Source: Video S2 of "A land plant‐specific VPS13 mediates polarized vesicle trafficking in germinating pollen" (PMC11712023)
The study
The authors ask what AtVPS13a, a member of a protein family generally linked to lipid transport between organelles, does in Arabidopsis thaliana pollen after pollination, using mutants, tagged protein, drugs and live imaging.

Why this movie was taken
To compare AtVPS13a with a dye that marks endocytic vesicles in a pollen tube growing in vitro, in liquid germination medium. Venus was inserted into the plant's own AtVPS13a gene just before the stop codon, so the signal reports the AtVPS13a fusion protein. FM4-64 is the endocytic vesicle marker dye. Two panels show the same tube: left AtVPS13a:Venus, right FM4-64. The label colours (green, magenta) only name the channels; both images appear to be shown in a false-colour intensity scale, apparently from dark/blue (low) to red (high). Confocal microscopy. The methods give 3-s intervals for pollen tube imaging, but no clock is printed and the spacing of these frames is not confirmed. Scale bars 10 µm.

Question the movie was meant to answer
Where is each signal found in the growing pollen tube over time, and how do the two distributions compare?

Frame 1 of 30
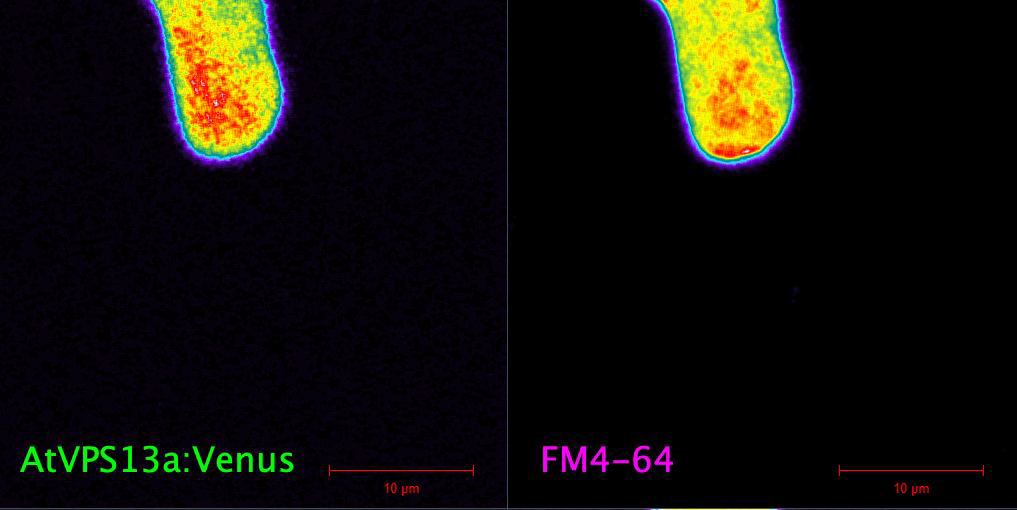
A pollen tube is a single cell that elongates only at its dome. Work in other pollen tubes shows actin-guided secretory vesicles delivering wall material and membrane to the apex, in excess of what the surface needs, so endocytosis retrieves the surplus. FM4-64 inserts into the plasma membrane and enters with that retrieved membrane, then spreads to recycling and endosomal compartments, so it reports membrane traffic rather than endocytosis alone. VPS13 proteins elsewhere bridge organelles and move lipids between them. The experiment asks whether AtVPS13a, tagged at its own locus, travels with this vesicle pool or occupies a different territory.

The tube, about 7 µm wide, already has dye throughout its cytoplasm, so uptake began before filming. FM4-64 is strongest in a thin cap against the apical membrane, where vesicles probably crowd near the fusion site, with a second patch a few micrometres behind. AtVPS13a:Venus also fills the cytoplasm but is grainy and peaks behind the apex, extending back along one flank without a matching apical cap. The two therefore overlap in the subapex and differ at the extreme tip. One frame cannot show whether the tube is growing, or whether the Venus grains are organelles or detector noise.

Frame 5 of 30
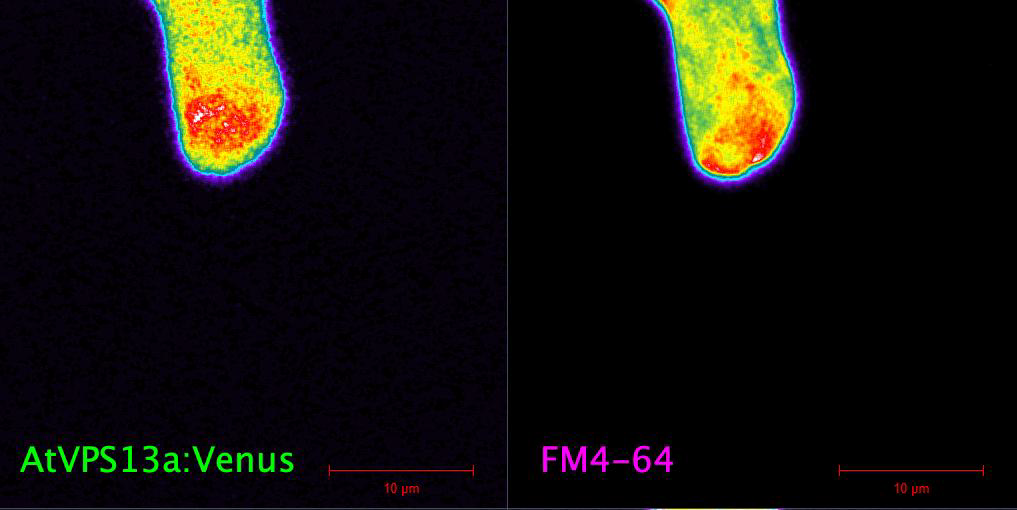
The tube is growing: its dome has advanced about 1.2 µm while the shank holds its width, so new surface is being added at the apex. The dye-labelled membrane pool reorganises as this happens. The FM4-64 cap first shifts from the pole onto one shoulder, then brightens there as a second patch forms on the other side of the pole. By now a shallow notch marks the outline beside the brightest shoulder patch, while the dome beyond it protrudes. Vesicles there may be queuing before fusion, or membrane may be being retrieved; the dye cannot separate these.

AtVPS13a does not follow those shifts. Its trail along the flank shrinks as the signal gathers into a compact subapical zone, which stays roughly 4 µm behind the advancing tip. That zone overlaps the inner dye pool only partly, and its brightest spots lie opposite the dye-rich shoulder. The protein's position is probably actively maintained, perhaps on subapical organelles or by cytoplasmic flow.

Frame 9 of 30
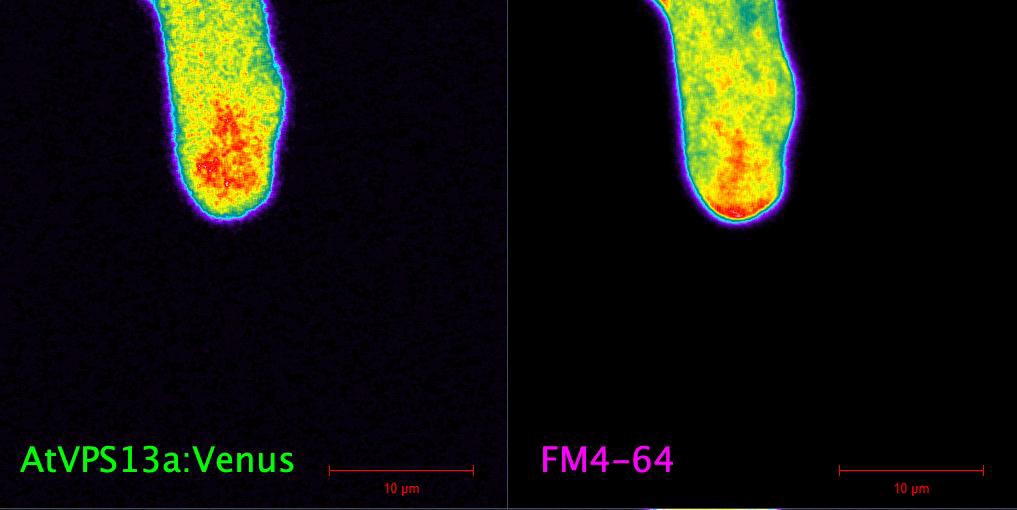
The tube has sped up: its dome advances about 3 µm, against 1.2 µm over the previous stretch of equal frame number. The shoulder pool of FM4-64 merges with the polar cap and the notch smooths away, leaving one cap centred on the pole. Membrane traffic has probably refocused on a single growth site. The new segment is narrower, and the older flank stays behind as a fixed bulge, so that wall has stopped expanding while only the apex yields.

Behind the cap, the inner dye pool draws out into an axial streak, probably vesicles carried rearward by cytoplasmic flow. AtVPS13a still holds a zone centred about 4 µm behind the tip and absent from the cap, but it also lengthens backward. When the dye streak leaned to one side, the protein leaned with it, so its earlier position opposite the dye was transient; AtVPS13a may share the subapical flow or compartments without joining the apical pool.

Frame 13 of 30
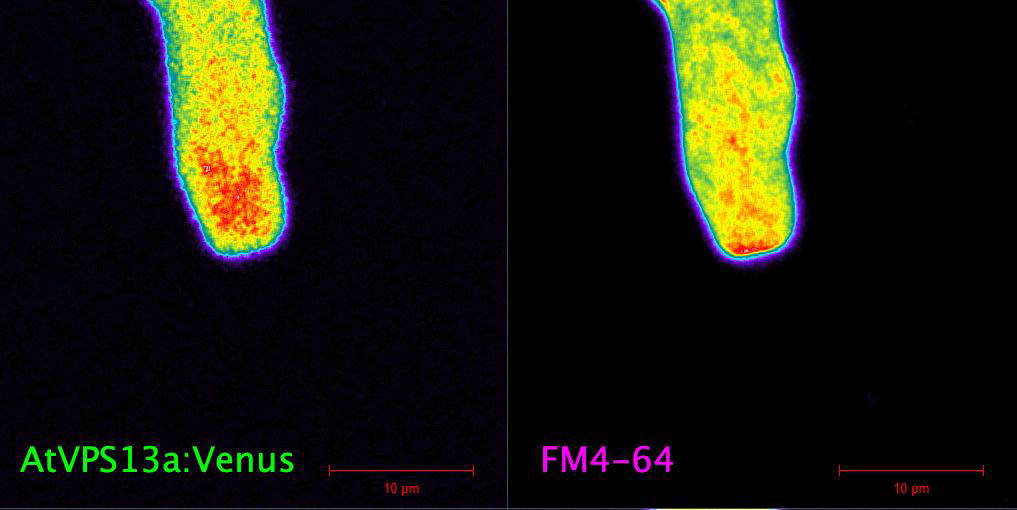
The tube keeps elongating at a fairly even pace, about 2.5 µm over these frames, but it now grows asymmetrically. Its dome flattens as the shoulder on the same side as the old bulge swells outward, leaving a waist between them, while the opposite flank becomes a straight taper. FM4-64 first concentrates tightly at the pole, then spreads toward the swelling shoulder before settling along the blunt front. Secretion has probably shifted toward that side, steering the tube, although uneven wall stiffness could also contribute.

The subapical dye pool separates from the cap, fades, re-forms and then thins into a patchy axial file, consistent with membrane moving in pulses. AtVPS13a remains a broad subapical zone about 4 µm behind the tip. It leans only slightly, by about 0.4 µm, toward the swelling side midway and is central again by the end, and it stays strong even when the inner dye pool fades. This weakens the earlier idea that shared flow alone positions the protein; a more stable subapical compartment or anchor is more likely.

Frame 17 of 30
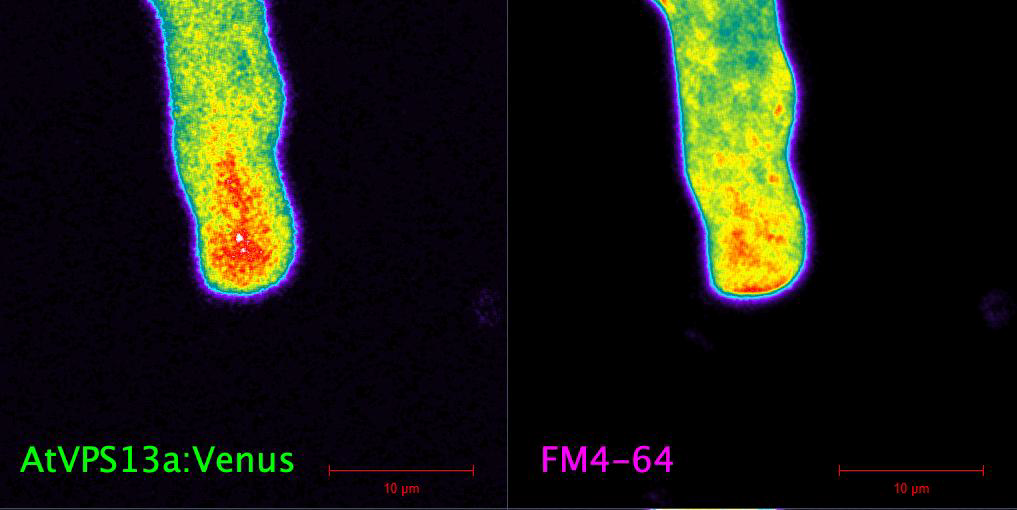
The tube swings back toward straighter growth: the tip advances about 2.7 µm at a nearly steady pace, while its axis, which had tilted toward the bulge side, turns back by roughly 14° and leaves a new segment with almost parallel sides. The front itself stays broad and blunt. The waist and old bulge stay fixed behind it, again placing expansion at the apex. The FM4-64 cap concentrates and brightens on the shoulder opposite the bulge, then recentres and thins to a weaker arc while elongation continues. Extra secretion on that shoulder probably fills it out and turns the tube back, although the dye does not report fusion. Cap brightness does not track growth rate closely; it probably reflects the shifting balance of vesicle arrival, fusion and retrieval.

AtVPS13a first tightens into its subapical zone, still brightest about 4 µm behind the tip, then extends a narrow axial tail to roughly 10 µm. The inner dye pool regathers within the protein's front zone, but its rearward signal is patchier and does not match that tail. A persistent subapical compartment with some protein drawn back by central cytoplasmic flow would fit, so anchoring alone is probably insufficient. The apical cap still lacks an AtVPS13a counterpart.

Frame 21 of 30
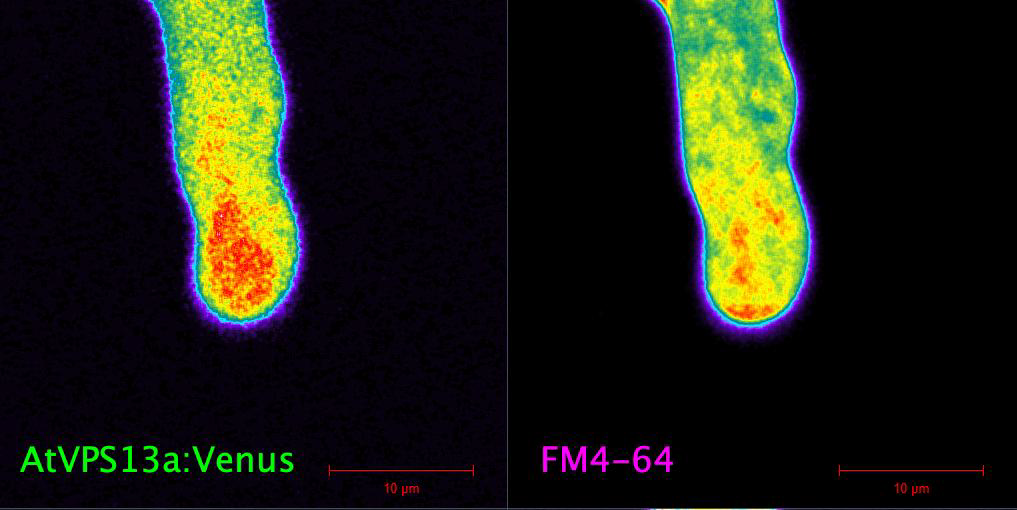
The tube keeps extending but slows, adding about 1.9 µm against 2.7 µm before, while its blunt front narrows into a hemispherical dome. The FM4-64 cap, already thin, spreads across the front, leans briefly toward the shoulder opposite the old bulge, then settles as a crescent centred on the pole. A recentred secretion site would explain the rounder tip. The crescent thickens a little but never regains the strength the cap had during faster growth, so reduced vesicle delivery could accompany the slowing; the dye alone cannot separate delivery from fusion and retrieval.

Behind it, the inner dye pool is displaced rearward from about 3 to 6–7 µm before dye reappears nearer the tip, consistent with renewed supply from the apex. AtVPS13a contracts, stretches and dims, then regathers about 3–5 µm back, joined to a bright strand near 7 µm and a patchy tail reaching roughly 14 µm along the flank opposite the bulge. The dye's oblique streak lies on the bulge side instead, so the tail probably reflects a partly different compartment or flow path. The polar cap still has no AtVPS13a counterpart.

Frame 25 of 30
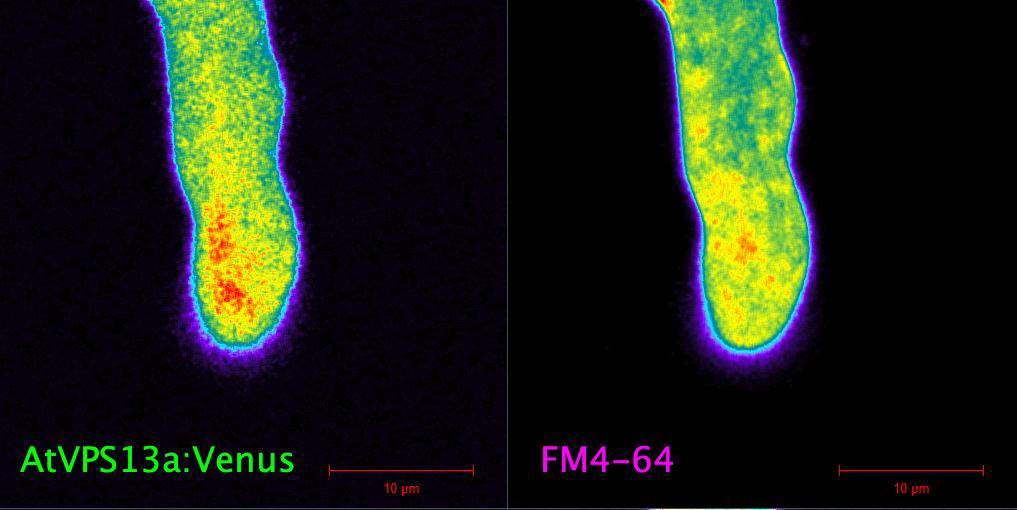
The tube keeps elongating at a steady pace, about 1.8 µm over this stretch, and the dome narrows from a hemisphere to a tapered tip, as if expansion were concentrated nearer the pole. Meanwhile the FM4-64 cap breaks up: it first loosens into an oblique band running inward, then leaves a small spot at the pole, then a faint rim, and finally no distinct cap. The first loosening is abrupt, at a time when AtVPS13a in the same apical cytoplasm has not dimmed, so vesicles have probably fused or been drawn back faster than they were replaced. After that a widening halo and fading of both signals at the apex suggest the tip is tilting out of focus, which could explain the final loss of the cap and part of the taper.

AtVPS13a briefly sends a strong tail back about 15 µm along the flank opposite the bulge, while the front of its zone holds about 1.5–2 µm behind the tip. The tail then retracts, the front withdraws to about 3 µm and the signal dims, leaving patches about 4 and 7 µm back on that flank. Dye gathers centrally beside the rear patch but not at the front one, so overlap remains partial.

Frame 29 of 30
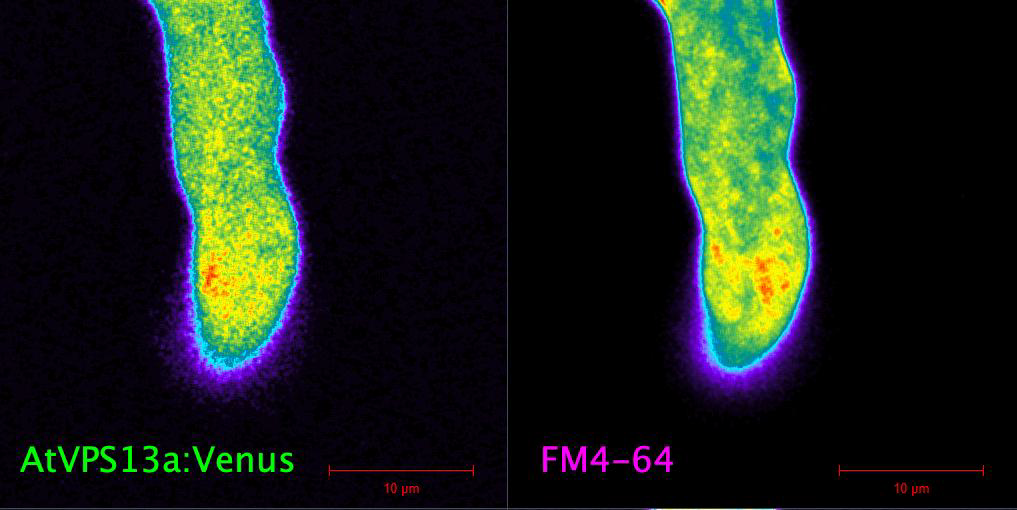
The tube still lengthens, by about 1.2 µm in this plane against 1.8 µm before, while its end tapers to a lopsided point. The tip is probably growing out of the focal plane: both signals dim at the extreme apex as the halo widens around it, especially on the flank opposite the bulge, whereas cytoplasm 8–10 µm back keeps most of its brightness, which argues against bleaching. True growth may therefore be faster than the in-plane advance, and the state of the apical cap can no longer be read.

Behind the apex, the FM4-64 pool first gathers on the flank opposite the bulge and stretches rearward, then its strongest patch appears about 5 µm back on the bulge side. Streaming or a redirected vesicle supply could explain this. AtVPS13a fuses its two patches into one subapical zone beside that first dye pool, spreads and dims, then leaves a small peak about 6 µm back on the same flank. The two signals thus overlap briefly before their peaks separate again, which favours shared subapical territory over stable association with one vesicle pool.

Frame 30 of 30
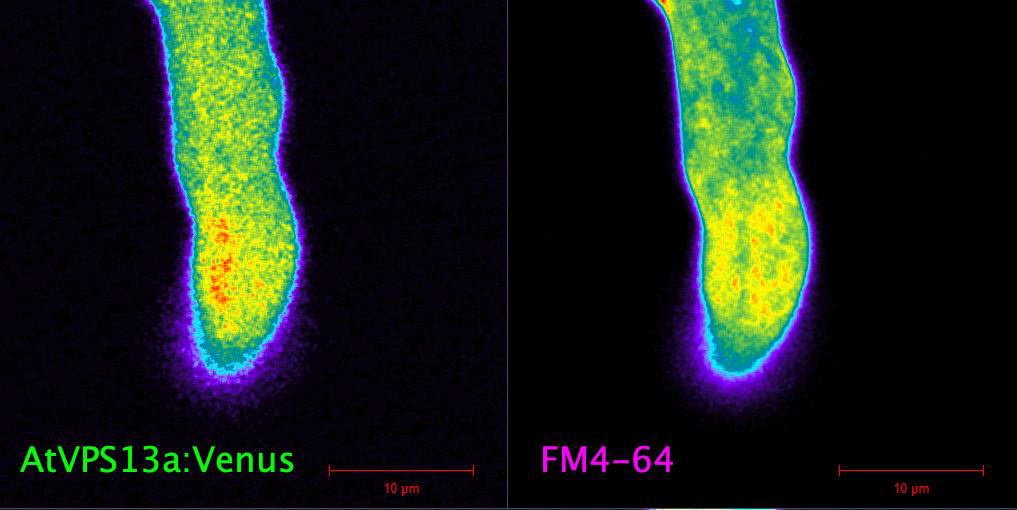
The tube is still elongating as filming ends, its tip advancing about 0.3 µm in this single step, so growth has not stalled although the apex stays dim in both channels, probably because it is leaving the focal plane. The concentrated FM4-64 patch on the bulge side disperses into small spots across both halves of the subapex, as if streaming were redistributing labelled compartments. AtVPS13a instead gathers again into an axial file about 5–11 µm back on the flank opposite the bulge. Dye lies within that territory too, but many of its strongest spots are central or on the bulge side.

Across the movie, AtVPS13a repeatedly rebuilds a subapical zone and extends rearward, whereas FM4-64 also formed a polar cap that the protein never matched while the tip was in focus. AtVPS13a probably occupies subapical compartments that only partly coincide with dye-labelled membrane; these images cannot identify them or show lipid transfer.

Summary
A pollen tube elongates by adding membrane and wall at its dome while the older wall stops expanding. Here the tip advanced about 15 µm over 30 frames. That would take roughly 87 s at the unconfirmed 3-s interval, or about 10 µm per minute. This is fast beside the 5.3 µm per minute quoted for Arabidopsis tubes (PMC4809301), so the true spacing may be longer.

From frames 1 to 9 growth sped up, peaking near 0.8 µm per frame, as FM4-64 moved from the pole to one shoulder and back into a single cap. From 9 to 13 the front swelled toward the old bulge's side. By 17 it had swung back, after the cap brightened on the opposite shoulder, and by 21 the blunt front had rounded, leaving a fixed waist. The cap thinned around 16–18, and advance fell from about 0.66 to 0.44 µm per frame. The cap broke up between 21 and 25. From 25 to 30 the tip tapered and dimmed, probably because it was leaving focus.

Throughout, AtVPS13a kept rebuilding a zone behind the apex, centred about 3.5–5.5 µm back until frame 21, then farther back and more variable. It sent out rearward tails while the inner dye pool gathered, streaked and dispersed. Secretion and retrieval probably drive the dye changes, but neither was resolved.

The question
FM4-64 fills the cytoplasm and concentrates both in a cap against the apical membrane and in shifting subapical patches. AtVPS13a:Venus also fills the cytoplasm but peaks subapically and has no polar cap. The two overlap partly behind the tip, most at frames 1, 9 and 17, and separate at the extreme apex. A bright cap without a Venus counterpart also argues against strong dye bleed-through. Across the front 10 µm the smoothed signals correlate only modestly and variably (r about 0.1–0.65, lowest at frames 21 and 29). Later their subapical peaks often lie on different flanks or at different depths.

The movie answers the distribution question clearly for this one tube through about frame 21, and only partly afterwards because of focus. It does not show whether AtVPS13a sits on endocytic vesicles, and it identifies no compartment.

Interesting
1. AtVPS13a's tail becomes one-sided. By frames 21–30 it runs along the flank opposite the bulge, while strong dye often lies centrally or on the other side. It could follow an actin track or an ER strand. Confidence is moderate for the pattern and low for the cause. Test with actin and ER markers, repeated in several planes and after latrunculin B.

2. Cap strength and tip speed are only loosely linked. A very bright cap accompanied slow growth at frames 4–5, elongation continued as the cap thinned around 16–18, and slowing followed. Cap brightness may reflect the balance of vesicle arrival, fusion and retrieval rather than secretion rate. Confidence is moderate, because only one tube was seen. Test by measuring tip speed against cap intensity, with an exocyst or RabA4 marker, in timed z-stacks.

3. The bulge and waist persist as a record of past growth direction. Dye sat on the bulge-side shoulder at frames 2–6 before the tip veered that way, and on the opposite shoulder at 14–15 before it swung back. Shifts in the secretion site may precede turning by a few frames. Confidence is low for the order and for cause, with only two shifts. Test with faster imaging of active ROP and pectin stiffness, or by local optogenetic ROP activation.

